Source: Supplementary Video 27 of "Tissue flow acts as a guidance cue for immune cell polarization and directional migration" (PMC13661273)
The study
The authors use Xenopus laevis embryos and cultured explants to ask how embryonic myeloid (EM) cells, the first immune cells, find their way through tissue, and whether movement of the surrounding ectoderm matters. One tool is Opto-IP, a light-activated system that makes ectodermal cells contract locally.

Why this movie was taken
It is the in vivo control for the optogenetic experiment, labelled "Control – No optogenetic contraction"; control embryos did not express Opto-IP. Tissue carrying EM cells labelled with the actin reporter Ruby-LifeAct was grafted into host embryos, filmed at about stage 26–28, anaesthetised and gently flattened under a coverslip. Whether this control received the blue light is not clear from the text. Left: fluorescence, inverted so that signal is dark. Right: computed outline of the EM cell, shown enlarged; blue means edge retraction, red to orange means protrusion (pale colours are not explained). Confocal imaging, 13 frames, clock 0 to 144 s, so about 12 s apart. Scale bar 25 µm (left).

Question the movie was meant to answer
How do the shape and edge of an EM cell in a living embryo behave over this period when no local ectoderm contraction is induced?

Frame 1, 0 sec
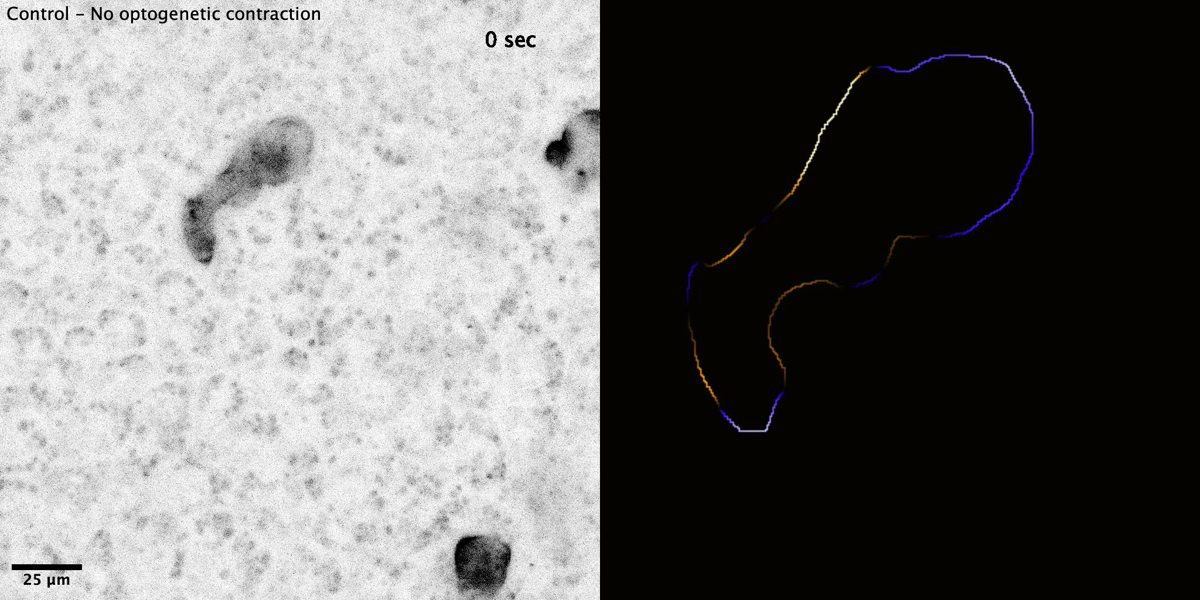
The system is an embryonic myeloid cell, one of the first immune cells of the *Xenopus* embryo, lodged in the living tissue of a host. The grafted cells carry Ruby-LifeAct, so signal reports mainly filamentous actin, while the surrounding host tissue is unlabelled and shows only faint speckle, perhaps autofluorescent granules. In migrating leukocytes generally, actin polymerisation or pressure-driven blebbing pushes the front out while actomyosin contraction pulls in the rear, so shape reflects both internal polarity and the surroundings. Here no ectodermal contraction is induced, so the cell's edge movements give the baseline against which a response to local tissue contraction can be judged.

The tracked cell is already elongated and asymmetric, about 70 µm along its bend, with a broad rounded lobe joined to a narrow, curved arm. F-actin is strongest in the arm and in the middle of the body, whereas the lobe has only about half that signal, with a thin rim. That could mean a contractile rear and a swollen front, but the edge map scores retraction around much of the lobe and at the arm's tip, with protrusion mainly along the flanks, palest and perhaps strongest along one side of the body. One frame therefore cannot assign a front. Other labelled cells differ: one is compact with an actin-rich cortex, another has a dense actin knob.

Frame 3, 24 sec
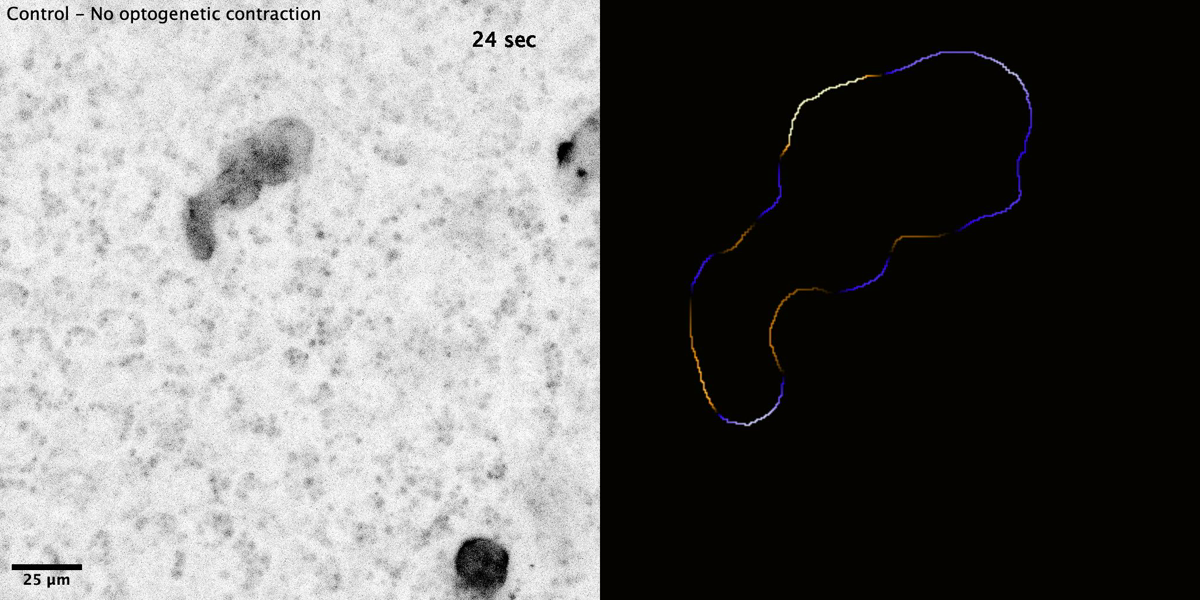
The tracked EM cell remodels its edge without travelling. The middle of its body bulges outward on one flank by roughly 4 µm, mostly between 12 and 24 s, turning a straight margin into a rounded dome near the base of the arm. Between this dome and the broad lobe only faint LifeAct signal reaches the traced edge, ahead of the denser actin. A smooth, rounded bulge without a dense actin rim suggests pressure-driven blebbing, with cytoplasm pushed out where the cortex is weak, although a broad actin-driven protrusion is possible. The edge map scores this flank as protruding, which fits. Meanwhile the arm begins to shrink: its tip and its outer flank each draw in by about 1 µm and its actin-rich patches fade slightly, perhaps as cortex contracts and turns over.

The bulge forms on the side away from a circled area of host tissue about 90 µm wide that touches the cell, marked at 12 s. The circle presumably marks the stimulation zone, but does not prove that light was delivered; host granules inside it hold their places, so the tissue is not contracting. Elsewhere, a neighbour's actin knob loses over a third of its dense area between 12 and 24 s and the compact cell rounds up, so cortical turnover is fast even without induced contraction.

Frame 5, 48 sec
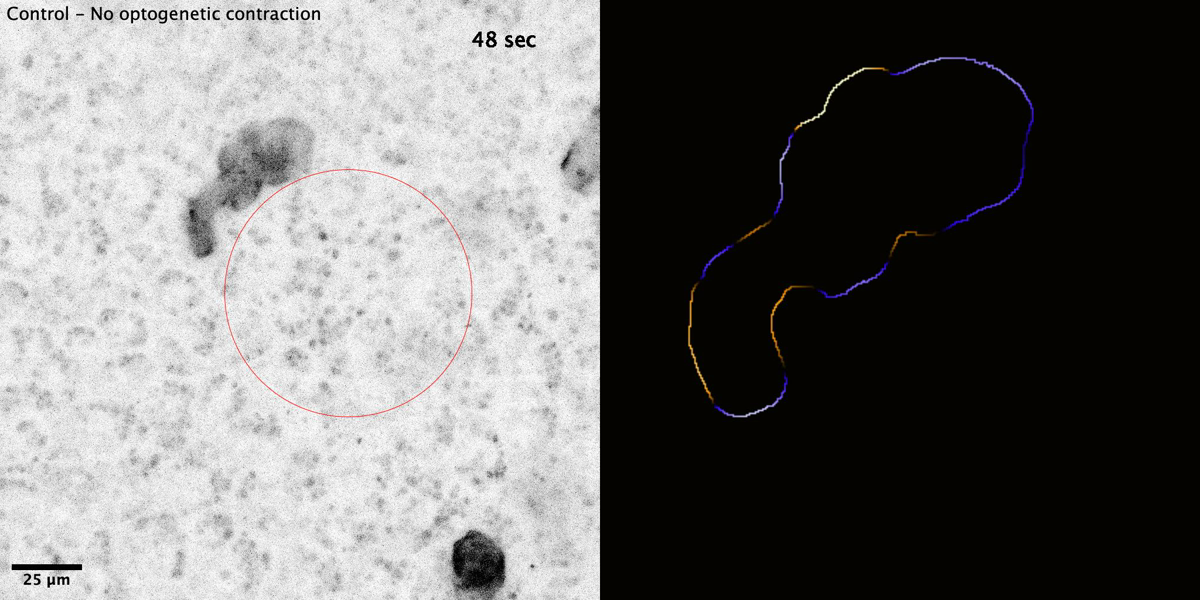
The EM cell keeps its first bulge and builds a second beside it, so its body is widening rather than cycling back. The dome near the arm holds its position, and between 36 and 48 s a rounded, actin-rich dome rises by about 2.5–4 µm on the same flank, next to the broad lobe, with a groove left between it and the lobe. Dense LifeAct now fills space that held only faint signal at 24 s. That order, a pale edge first and actin-rich cortex after it, fits a bleb being stabilised by new cortex, although actin-driven extension is also possible. The traced outline dips inward along this flank at 36 s, but LifeAct signal extends beyond it there, so the dip is probably a tracing error and not a withdrawal.

The arm keeps giving way: its tip shortens by about another 1 µm and its outer flank draws in by a similar amount, even though that flank is scored as protruding. Shortening there with widening of the body suggests cytoplasm is shifting from arm to body.

The host circle reappears at 48 s, but the granules inside it stay in place and the cell extends nothing toward it. The field-edge neighbour's actin knob thins to a narrow cortical bar and its second spot disperses, while the compact neighbour raises a small dome of about 1.5 µm by 48 s.

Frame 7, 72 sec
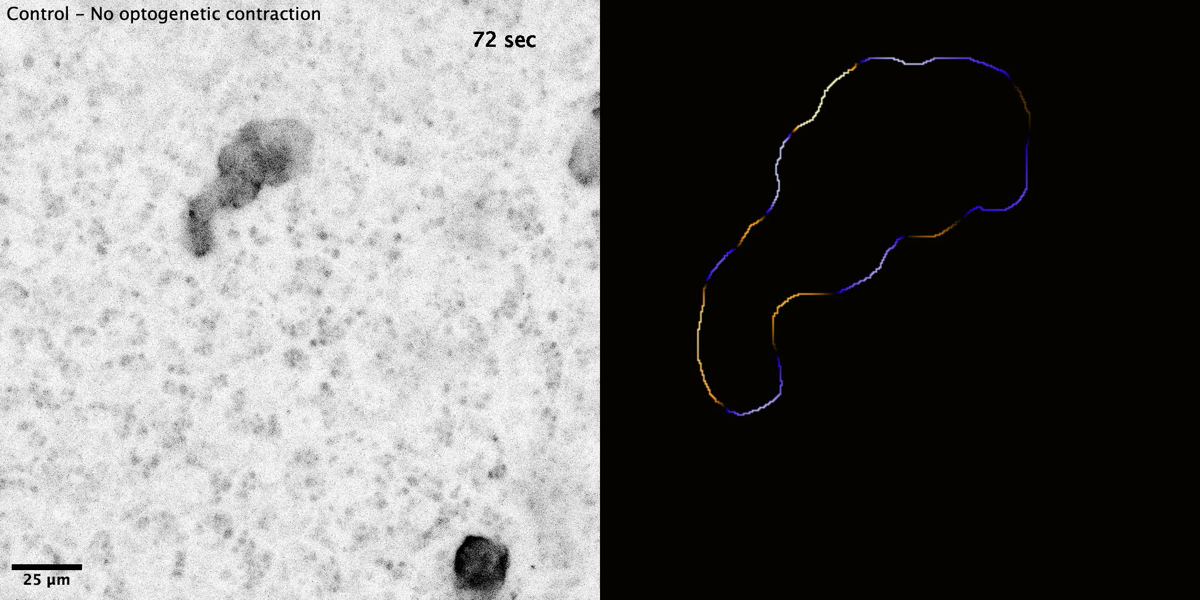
The EM cell consolidates its widened body and begins to reinflate the arm, still without travelling. The dome next to the lobe gains about another 1 µm and the groove between it and the lobe fills by a similar amount between 60 and 72 s, as if cytoplasm or cortex is being redistributed between neighbouring bulges. A dense F-actin spot becomes distinct on the body's opposite flank, facing the marked host area, so cortex is also concentrating there.

The lower part of the arm moves its outer flank out by about 2 µm, mostly between 60 and 72 s, reversing its earlier narrowing and now matching its protrusion colour. The traced outline stays narrow there at 72 s, but LifeAct signal spreads beyond it. The arm's actin grows paler as this happens, which would fit a weaker cortex yielding to pressure. The outline also draws a corner on the pale lobe from 60 s, yet the lobe's faint LifeAct edge shifts outward nowhere, so the corner is probably uncertain tracing and no sign of attraction to the marked area.

The field-edge neighbour's cortical actin bar fades by 60 s and is gone by 72 s as its visible edge draws in about 2 µm, consistent with local disassembly. The compact neighbour's small dome gains dense actin by 60 s and flattens by 72 s, a short bleb-like cycle.

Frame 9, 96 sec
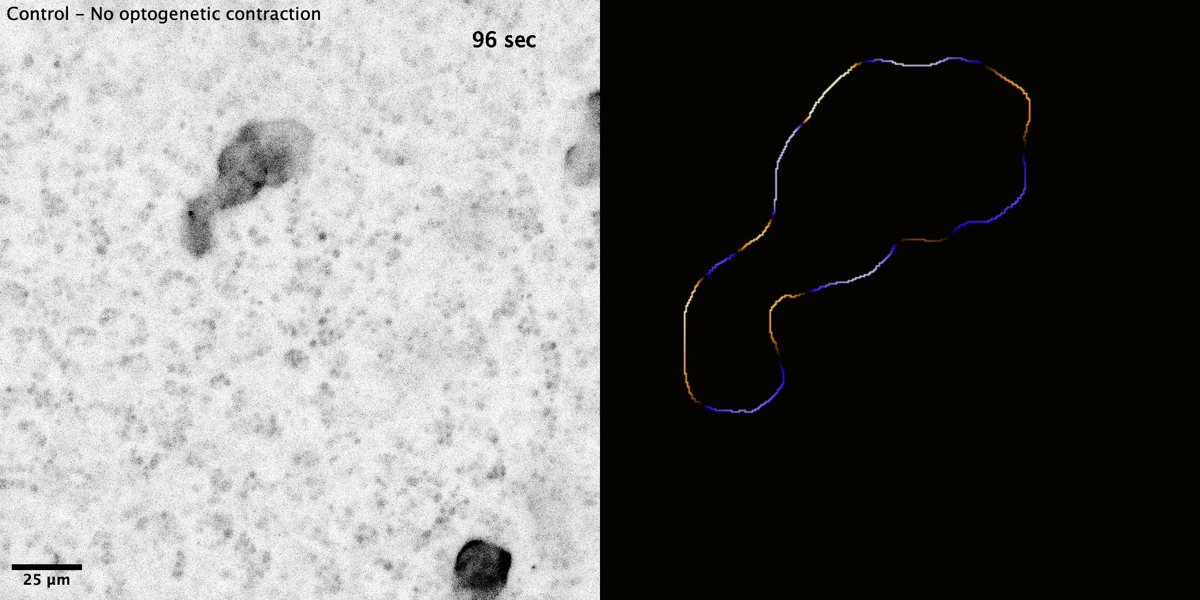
The EM cell holds its new, broader shape while actin keeps leaving the arm and gathering in the body. The arm's outer flank, already re-expanded, moves by less than 1 µm, mostly by 84 s, and its traced end becomes blunter. The arm's F-actin signal falls a little further, leaving a persistent dense spot near its junction with the body, while the body's signal rises slightly. Host granules stay equally sharp, so a focus change is an unlikely cause. Transport of cortex or cytoplasm out of the arm, or local disassembly there and assembly in the body, would both fit.

The notch between the body's two domes becomes shallower and the bulged flank keeps its position instead of retracting, so the flank is being stabilised, yet it shows no sustained advance that would mark a leading edge. Its actin is also becoming denser. The edge colours change slowly and mostly agree with the gradual drift of the LifeAct edge, so they probably report smoothed movement and not single-frame steps.

The compact neighbour's upper margin is smooth again, with a continuous actin arc, and actin builds up along one side. The neighbour at the field's edge loses a dense patch at one end and gains a faint rim of actin along its side, suggesting that cortical actin reorganises within tens of seconds.

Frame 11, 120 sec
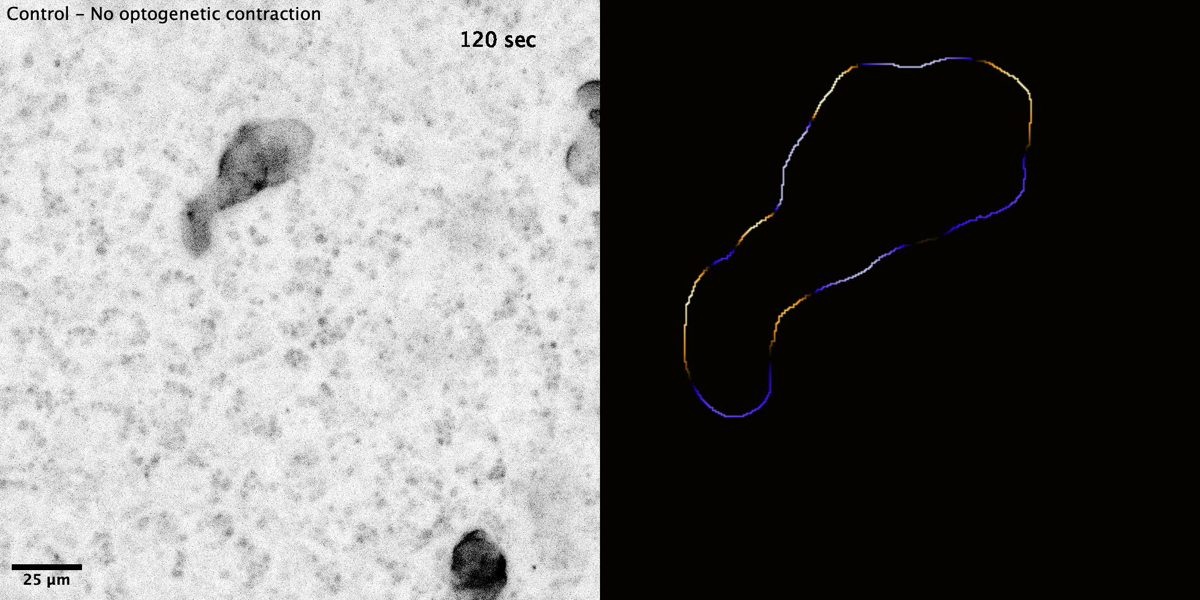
The EM cells keep recycling their cortex, and the compact neighbour now gives the clearest sign of blebbing. A paler dome rises about 3 µm beyond its dense actin rim at 108 s, at the pole where a smaller dome came and went earlier, and by 120 s much of the dome is actin-rich. That order fits membrane lifting off the cortex under pressure, followed by cortex rebuilding beneath it, as described for blebs in other cells (PMC3989058), and makes blebbing more plausible for the tracked cell's smooth bulges. At the field's edge, another actin-rimmed dome extends roughly 4 µm into view between 108 and 120 s, perhaps at a similar stage.

The tracked cell becomes smoother without travelling. Its arm gives up part of its recent width as the inner flank near the tip draws in about 1 µm, and the tip pulls back by a little under 1 µm. The body's outer flank, where the domes had risen, gains a denser band of actin. The F-actin spot on the opposite, straightening flank, beside the host area circled at 108 s, grows brighter too, continuing a build-up that began about a minute earlier. Cortical tension on both sides could smooth these margins, but the cell sends nothing toward the area, whose granules stay in place.

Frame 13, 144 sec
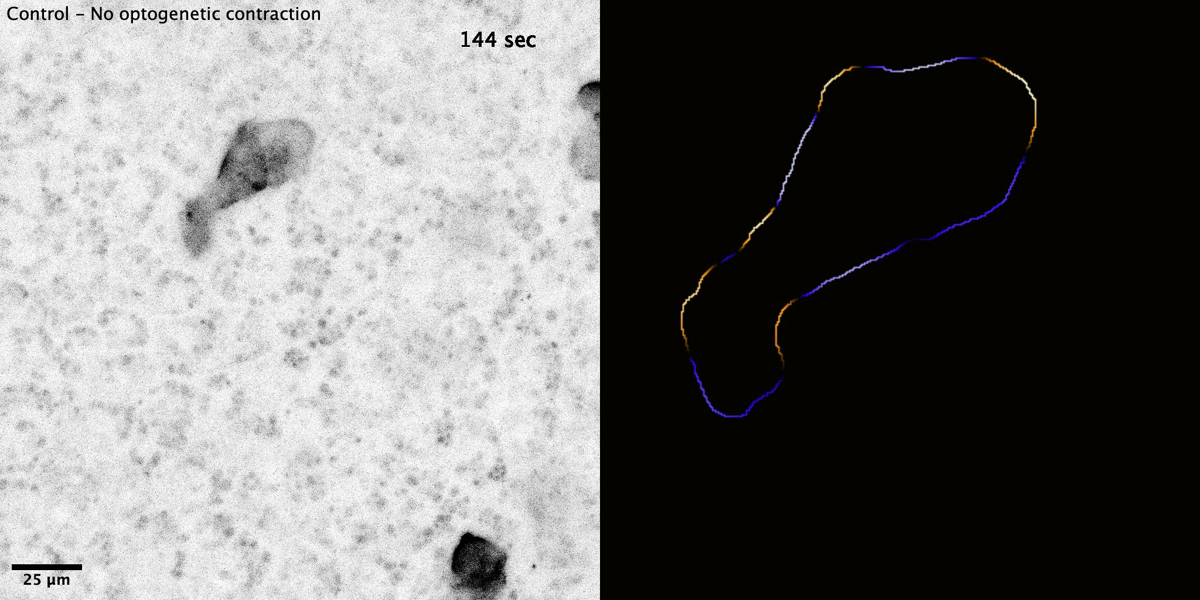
The EM cells end the movie still turning over their cortex, and the tracked cell has changed shape more than place. Its outer body flank straightens as the dome near the arm draws in by about 1 µm while the one next to the lobe edges out by a similar amount, and a dense actin band lines this margin. The side facing the formerly circled area draws in by about 1 µm near the arm, and the arm's inner flank near the tip stays drawn in, agreeing with its retraction colour; the small bulge traced there at 144 s has no matching LifeAct signal. The lobe's far end creeps outward by about 0.5 µm.

The compact neighbour's newly actin-rich dome becomes angular and pulls in by roughly 1–2 µm, as expected if a rebuilt cortex is contracting after a bleb. At the field's edge, one dome loses its actin rim by 144 s and its fading edge draws in by about 2 µm, while the cap beside it grows denser.

Across 144 s, the cell shortens from about 71 to 66 µm, widens by about 2 µm and shifts its centre by about 2 µm, mostly through arm-tip shortening and lasting flank growth. This control therefore shows restless edge activity that partly persists as a change of shape, without sustained polarised migration, though so short a recording cannot exclude slower movement.

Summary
Embryonic myeloid cells carry a contractile actin cortex. Where it weakens, internal pressure can probably push the edge out, and where it is rebuilt, contraction can pull the edge back or hold it. LifeAct shows the F-actin but not myosin or pressure, so this mechanism is partly inferred.

The tracked cell starts elongated, with a pale lobe and an actin-rich arm. Its body flank bulges about 4 µm by 24 s, and a second, actin-rich dome rises beside it by 48–60 s. Neither bulge collapses: most of the gain is still there at 144 s, under a dense actin band. Meanwhile the arm's tip shortens by almost 3 µm in all, its outer flank draws in and then re-expands by about 2 µm, and its inner flank later draws in. A compact neighbour raises a small dome at 48 s that flattens by 72 s, then a pale one at 108 s that is actin-rich by 120 s and slightly retracted by 144 s, the clearest bleb-like sequence. The tracked cell becomes shorter and wider, but its extensions are not converted into migration.

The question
Without induced contraction, the tracked cell keeps its lobe-and-arm form and its place while its edge makes local movements of about 1–4 µm. Some reverse, as on the arm; others last, so it shortens from about 71 to 66 µm and its centre shifts about 2 µm. The frames at 12, 24 and 48 s show the flank growth; those from 60 to 144 s show the arm re-expanding and paling and the body's margins straightening. It extends nothing toward the circled area, and its centre ends about 1.5 µm farther from it through shape change.

Host granules inside the circle move inward by less than 0.1 µm on average, so the tissue does not contract. In the companion movie with induced contraction (Supplementary Video 26), tissue inside the circle moves inward by over 2 µm, and an EM cell there extends a dense actin process toward it by over 20 µm within about 3 min. Nothing like that appears here. The answer is still partial: one tracked cell, 144 s, gentle flattening and uncertain light exposure. The traced outline sometimes strays 2–3 µm from the LifeAct edge, whereas the edge colours agree with its slow movement along roughly three-quarters of the moving edge, so single-frame jumps of the outline deserve caution.

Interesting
The arm's mean F-actin signal falls by about a quarter and its area shrinks between 0 and 144 s, while the body's signal rises and the cell's total stays constant. The cell may be moving cortex and cytoplasm from arm to body, perhaps before repolarising. Confidence is moderate: host granules stay equally sharp, so a focus change is unlikely, but the arm could tilt out of plane. Image z-stacks with LifeAct, a membrane marker and a myosin reporter for longer.

The broad lobe stays actin-poor for the whole movie, with a fairly sharp border to the denser body. It could be a long-lived, weakly cortical compartment, a thin sheet, or part of a second, overlapping cell. The contrast is clear but its cause is not. Mosaic membrane labelling in three dimensions would separate these.

The compact neighbour's two domes rise at the same pole about a minute apart, and each gains actin within about 12 s of being seen before pulling in. Blebbing may be the default edge activity of these cells, and the tracked cell's bulges may be blebs that were stabilised. Confidence is moderate, from two events in one cell. Film a membrane marker with LifeAct every 1–2 s, and inhibit myosin II or Arp2/3.

